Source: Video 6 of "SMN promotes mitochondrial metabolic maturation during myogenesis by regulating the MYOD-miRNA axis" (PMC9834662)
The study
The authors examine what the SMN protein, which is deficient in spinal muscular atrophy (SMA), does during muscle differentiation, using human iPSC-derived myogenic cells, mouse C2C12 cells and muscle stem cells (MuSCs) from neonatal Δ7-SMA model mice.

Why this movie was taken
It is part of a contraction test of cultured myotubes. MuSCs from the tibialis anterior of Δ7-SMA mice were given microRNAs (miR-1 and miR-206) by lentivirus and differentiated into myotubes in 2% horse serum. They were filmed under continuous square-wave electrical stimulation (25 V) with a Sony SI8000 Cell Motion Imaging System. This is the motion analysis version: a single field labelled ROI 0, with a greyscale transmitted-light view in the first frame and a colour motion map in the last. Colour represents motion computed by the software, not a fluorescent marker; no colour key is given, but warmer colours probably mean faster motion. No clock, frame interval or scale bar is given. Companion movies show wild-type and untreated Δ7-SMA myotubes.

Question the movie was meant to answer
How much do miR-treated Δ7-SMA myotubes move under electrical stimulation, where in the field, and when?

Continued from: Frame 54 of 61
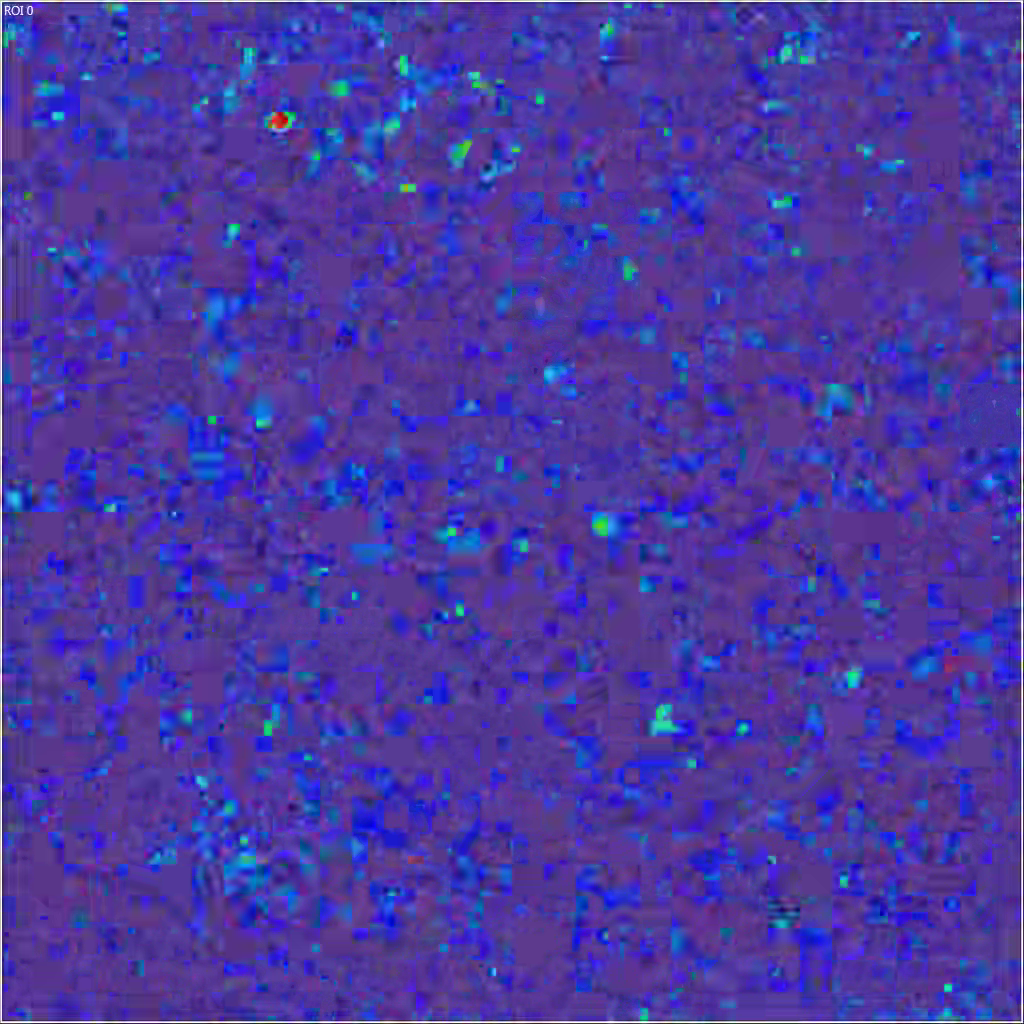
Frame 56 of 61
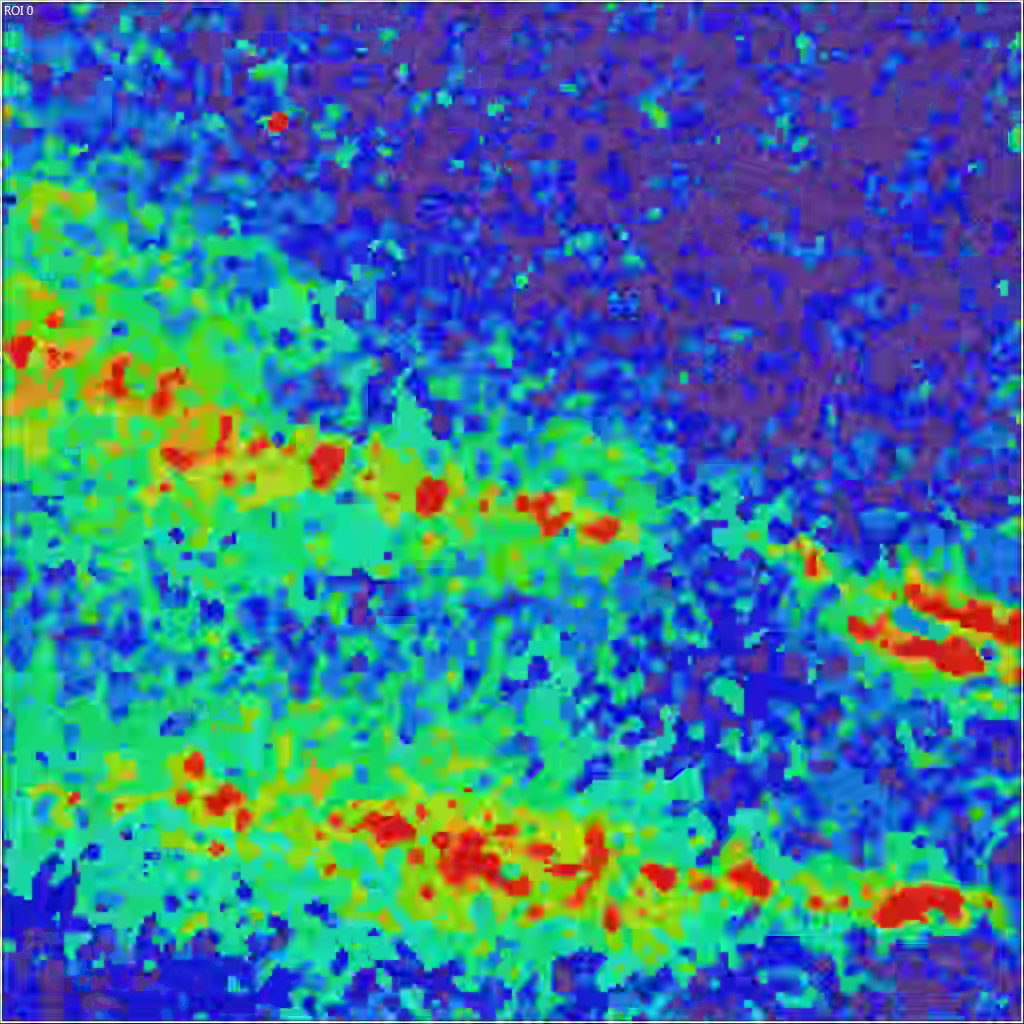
The bundle beside the central line and the lower tube now move together, both fast along much of their lengths, in the widest movement of the film so far. Weak movement outlines the same tubes one frame earlier, then rises sharply, perhaps as calcium recruits more sarcomeres and the tubes overcome elastic resistance. The central line lies mostly within a slower halo of attached cells and is fast only near the end it shares with the bundle. A far corner stays near baseline, arguing against a shift of the dish. The bundle again has a nearly still stretch towards that shared end, consistent with opposing pulls. Beyond it, two parallel fast tracks could be neighbouring tubes or the two edges of one moving tube.

These are the tubes that moved at frame 53, so the two bursts could be contraction and recoil of one event, or two contractions; the map gives no direction. Frame 56 follows frames 7, 24 and 40 at steps of 16 to 17 frames, which suggests one pulse per cycle with several movements in each. Its much greater speed may partly reflect where sampling fell within a brief twitch. Pulse timing remains unseen.

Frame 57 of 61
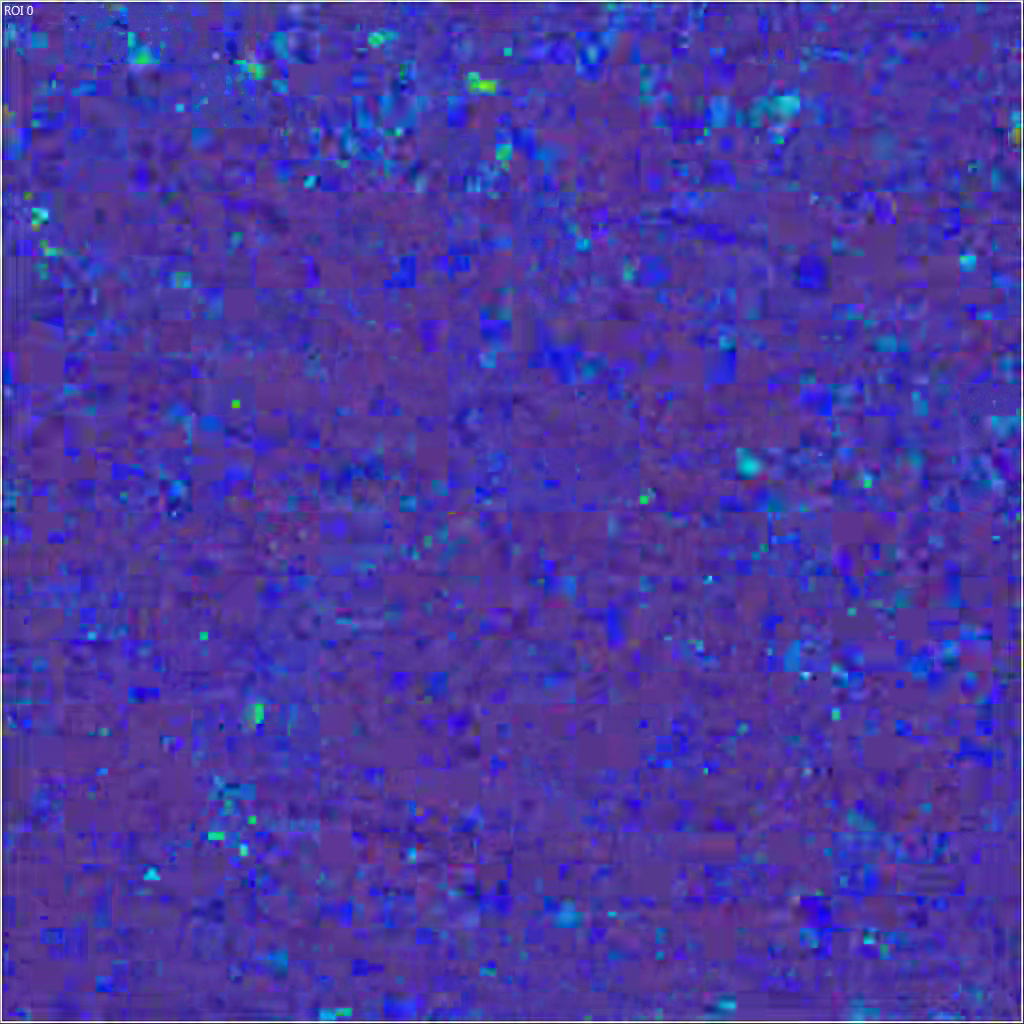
The myotubes stop together within one frame step: the bundle beside the central line, the lower tube and the paired fast tracks at the shared end all drop to baseline, and only small isolated spots remain, none following a tube. The slower halo stops with them, as expected if it was mostly attached cells being dragged, although a slower tube contracting within it would stop in the same way.

Strong bursts have repeatedly ended this abruptly, as at frames 8, 20 and 54, so a brief fast phase seems to be a consistent feature of this culture. If frame 56 was shortening, the tubes are probably now held short, with crossbridge force balancing elastic resistance until SERCA lowers calcium. Alternatively, they shortened and recoiled between sampled frames, or frame 56 was itself the recoil.

Slower movement retracing the same tubes around frame 59 would favour a hold followed by relaxation. In earlier cycles a second, usually weaker, movement came about five frames after this phase, at frames 12, 29 and 45, so the next would fall around frames 61 to 62, at or just beyond the end of the film.

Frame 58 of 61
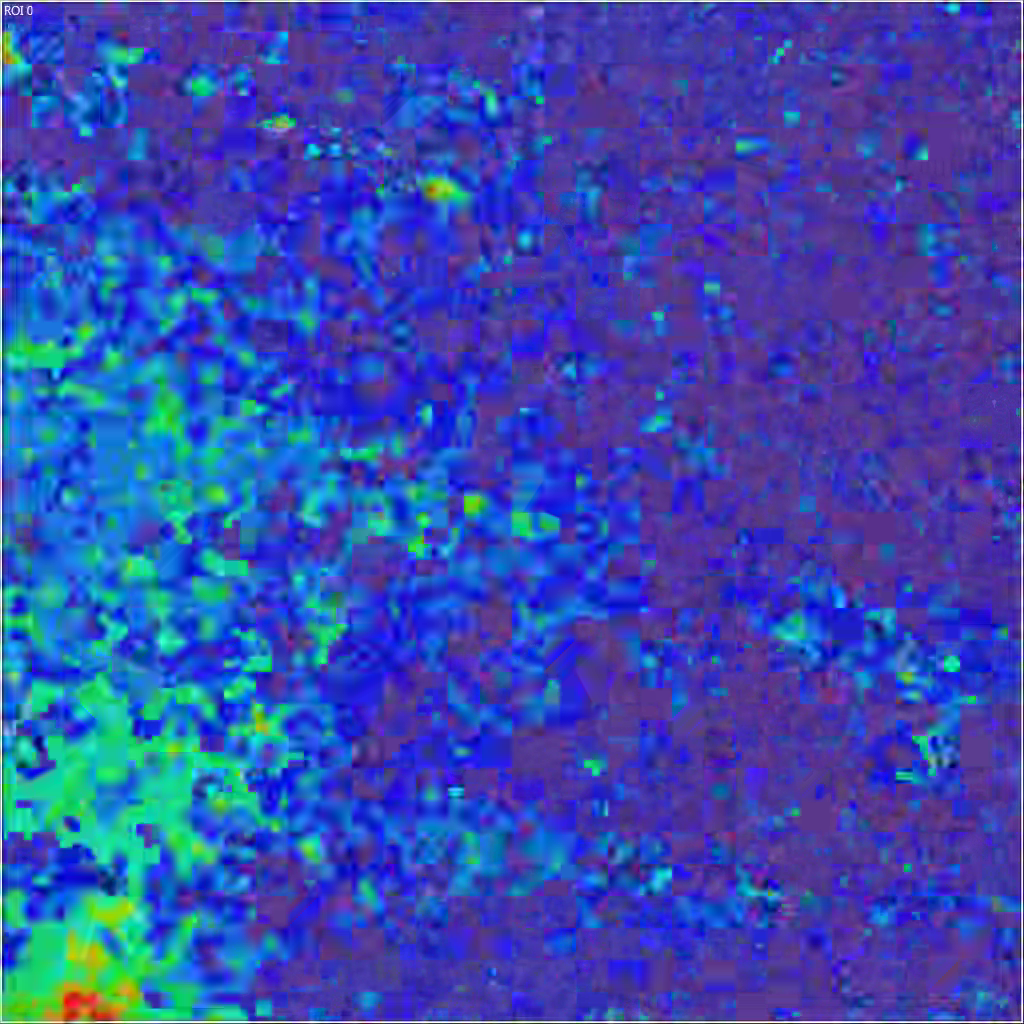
The culture moves again after one still map, but mostly as a sheet and not as separate tubes. Motion is fastest in a compact corner area at the field edge and weakens inward across tubes and the layer between them, while the opposite upper region stays near baseline. That gradient suggests a pull entering from the edge, probably from a myotube outside the field or a clump contracting in the corner and dragging attached cells, much as at frame 25. The same corner also moved weakly at frames 9 and 42, so it responds every 16 to 17 frames, just after the tubes. This regularity favours a pulse-driven contraction over a slow drift of the sheet, though compression may exaggerate its extent.

Weaker patches reach mid-field along the bundle beside the central line, reappear near the shared end and follow part of the lower tube. These tubes may be starting to lengthen as SERCA lowers calcium, or may simply be carried by the pull from the corner. The motion retraces them too loosely to confirm the hold and relaxation suggested at frame 57, and its fastest part lies elsewhere.

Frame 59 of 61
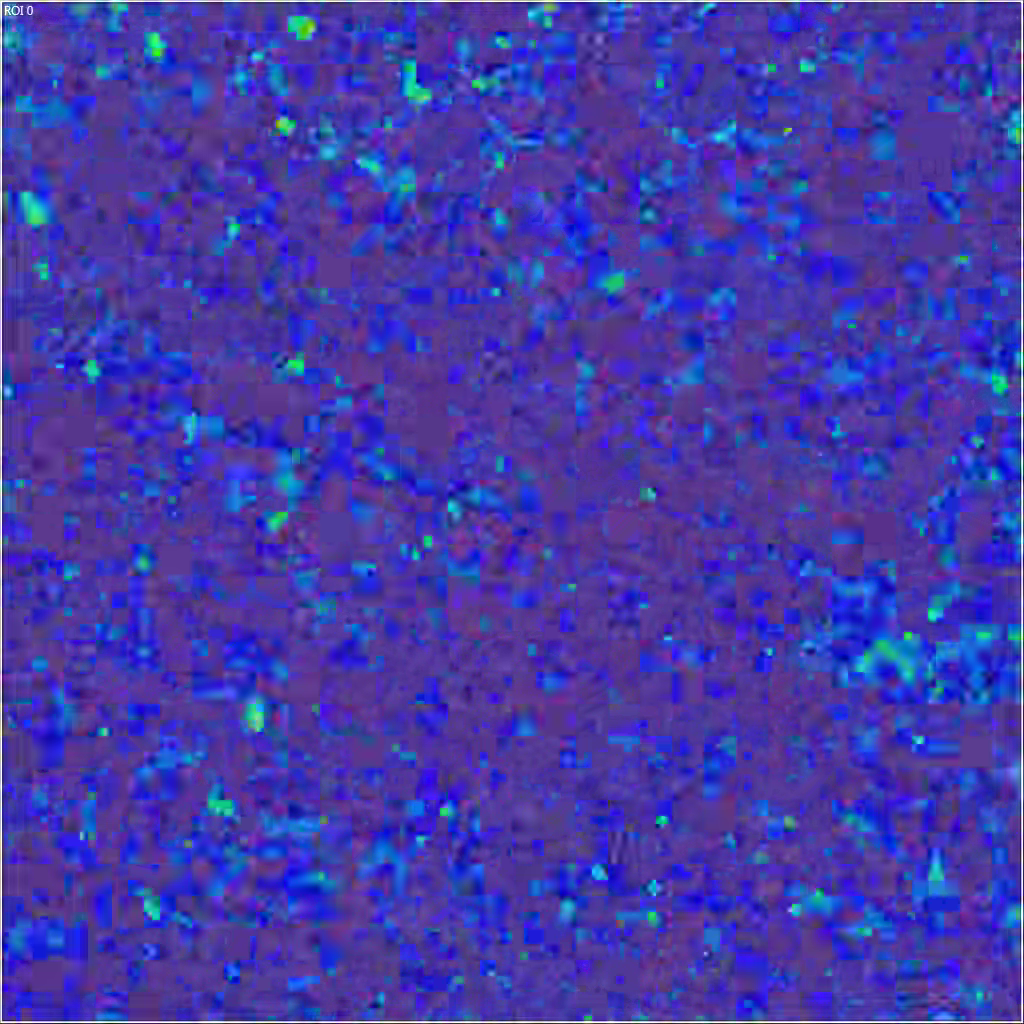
The culture falls back to near-baseline within one frame step. The sheet movement, including its fast corner, stops almost everywhere, and no myotube moves along its length. Unlike the diffuse motion at frame 35, it does not narrow onto the tubes, so relaxation of these tubes loses support as its cause. A brief pull from a tube or clump at the field edge seems likelier. The stop does not mean that the corner has relaxed: in a companion recording of this field, it shifts quickly in each cycle and creeps back over several frames, which would barely register on a speed map.

The slow retracing of the tubes proposed for about frame 59 is also missing. If frame 56 was shortening, the tubes may have recoiled between sampled frames or during frame 58, hidden within the wider motion. They could also still be held short, since speed does not report length.

Only a small slow area remains near the end shared by the central line and its neighbouring bundle, close to patches already there at frame 58. This tube end may still be settling on its attachments, although local calcium release or noise could look the same.

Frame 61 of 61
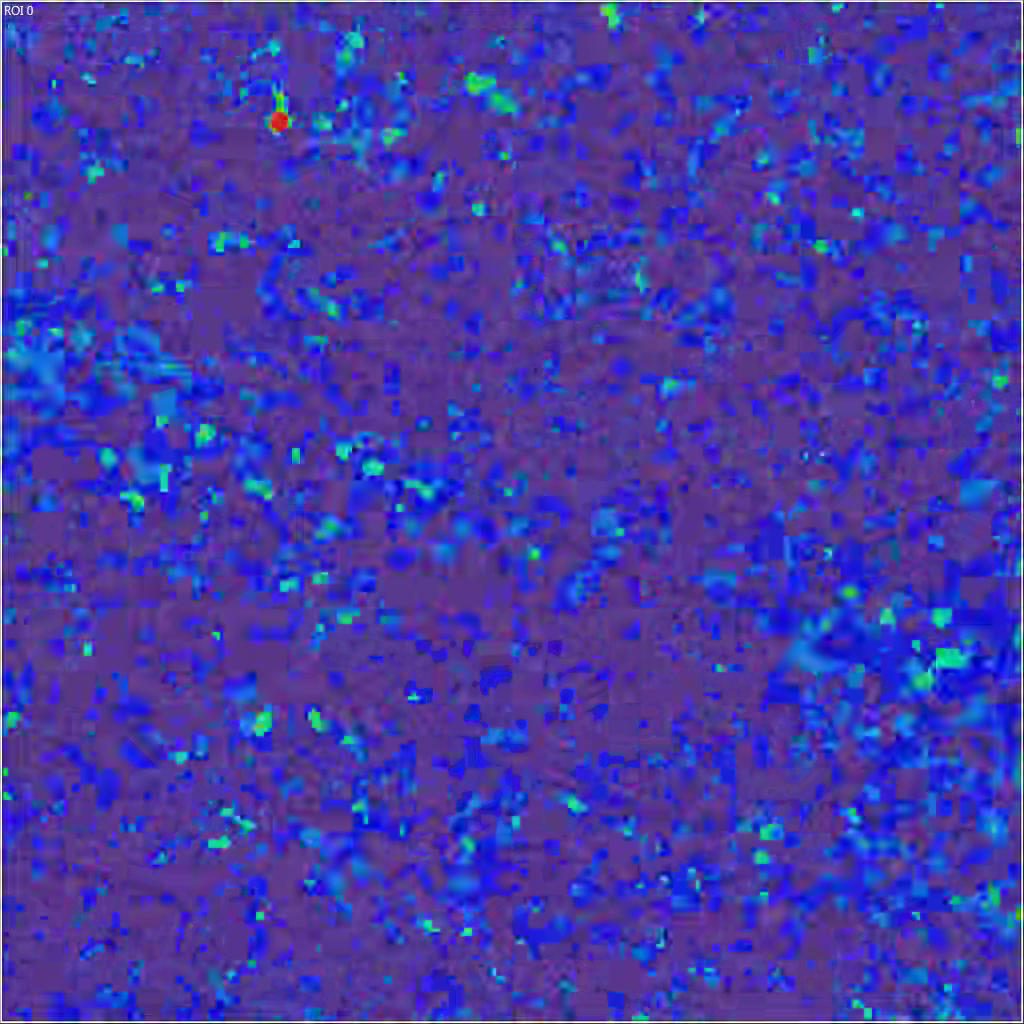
The bundle beside the central line probably begins another weak movement just as the film ends. The culture is close to its quietest at frame 60. One frame later, slow motion returns at the shared end of the central tubes and in a broken chain of patches running inward along the bundle from its other end, with a stretch between them largely still. Tubes pulling on both attachments could produce this.

The timing follows frames 12, 29 and 45 by steps of 16 to 17 frames, as predicted. Those movements were moderate and came about five frames after a stronger phase, so late relaxation, as SERCA clears calcium, is at least as likely as new recruitment of sarcomeres. The fast compact spot at frames 60 and 61 lies off the main tubes and is probably a loose cell.

Overall, these SMN-deficient, miR-treated tubes move in brief, repeated, tube-aligned bursts, unevenly recruited from one to the next. That supports contractile competence. A cycle of about 16.5 frames also appears in the wild-type and untreated companion maps, so it probably reflects the pulses, although they are not marked.

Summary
MuSC-derived myotubes are syncytia in which an electrical pulse normally depolarises the membrane. Cav1.1 then opens RyR1, calcium lets myosin shorten the sarcomeres, and SERCA clears the calcium so the tube relaxes. Frame 1 shows that these SMN-deficient, miR-treated cells have fused into long, roughly parallel tubes. Through frame 4 the map shows only scattered or diffuse motion. Tube-aligned bursts then appear in two partly separate sets: the long central line (frames 7, 19, 22, 50), and the bundle beside it with the lower tube (frames 7, 24, 53, 56, and more weakly 12, 29, 36–37, 39–40, 45). Most stop within one or two frames. The slower retracing at frame 22 is probably relaxation of the central line, but speed without direction cannot prove it. A corner at the field edge moves at frames 9, 25, 42 and 58, probably a pull from a clump or a tube outside the field. Similar movements return about every 16.5 frames, and frame 61 shows the next one starting weakly. Neither calcium nor pulses are shown, so the trigger is inferred.

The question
The movie answers this partly. Where: motion concentrates on the central line, the adjacent bundle and the lower tube, with slower movement in attached cells. When: several brief movements occur in each cycle of about 16.5 frames, between quiet maps such as 8, 54, 57 and 60. The wild-type, untreated and a second treated map share this spacing, so it is probably the pulse interval. How much is only relative: medium-to-fast motion covers about 17% of the field at frame 56 and about 0.1% or less in those quiet maps. In the companion maps the largest values are about 21% (wild type) and 1% (untreated, where only one or two tubes twitch). If the colour scales match, treated tubes move more than untreated ones, but one field of each, with different tube numbers, cannot establish a microRNA benefit. The small, fast spot off the tubes persists in quiet maps (8, 54), so it should not be counted as contraction.

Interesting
1. Tubes lying side by side are recruited separately. The central line moves almost alone at 19 and 22, and the bundle and lower tube largely without it at 24 and 53. Thresholds, recovery or calcium release may differ. I am confident in the separation, but not in its cause. Calcium imaging with recorded pulses and stepped voltage would separate failed excitation from failed contraction.

2. The three most extensive bursts come late (50, 53, 56). Repeated stimulation may raise resting calcium and potentiate the response, or spontaneous twitches may join in. Confidence is low, because a brief twitch sampled once per frame can look strong or weak by chance: wild-type bursts at the same spacing vary about sixfold. Faster filming with pulses on and off, plus calcium imaging, would test it.

3. The bundle keeps a nearly still stretch about two-thirds along its length while both ends move (12, 45, 53, 56). In a companion recording of the same field, its ends shift in opposite directions, stay displaced for about three frames and return, three times about 16 frames apart. Opposing pulls probably balance at the still stretch, and tubes probably hold their length between fast movements; which movement is shortening remains unknown. α-actinin staining and traction-force measurement along the same tube would test this.

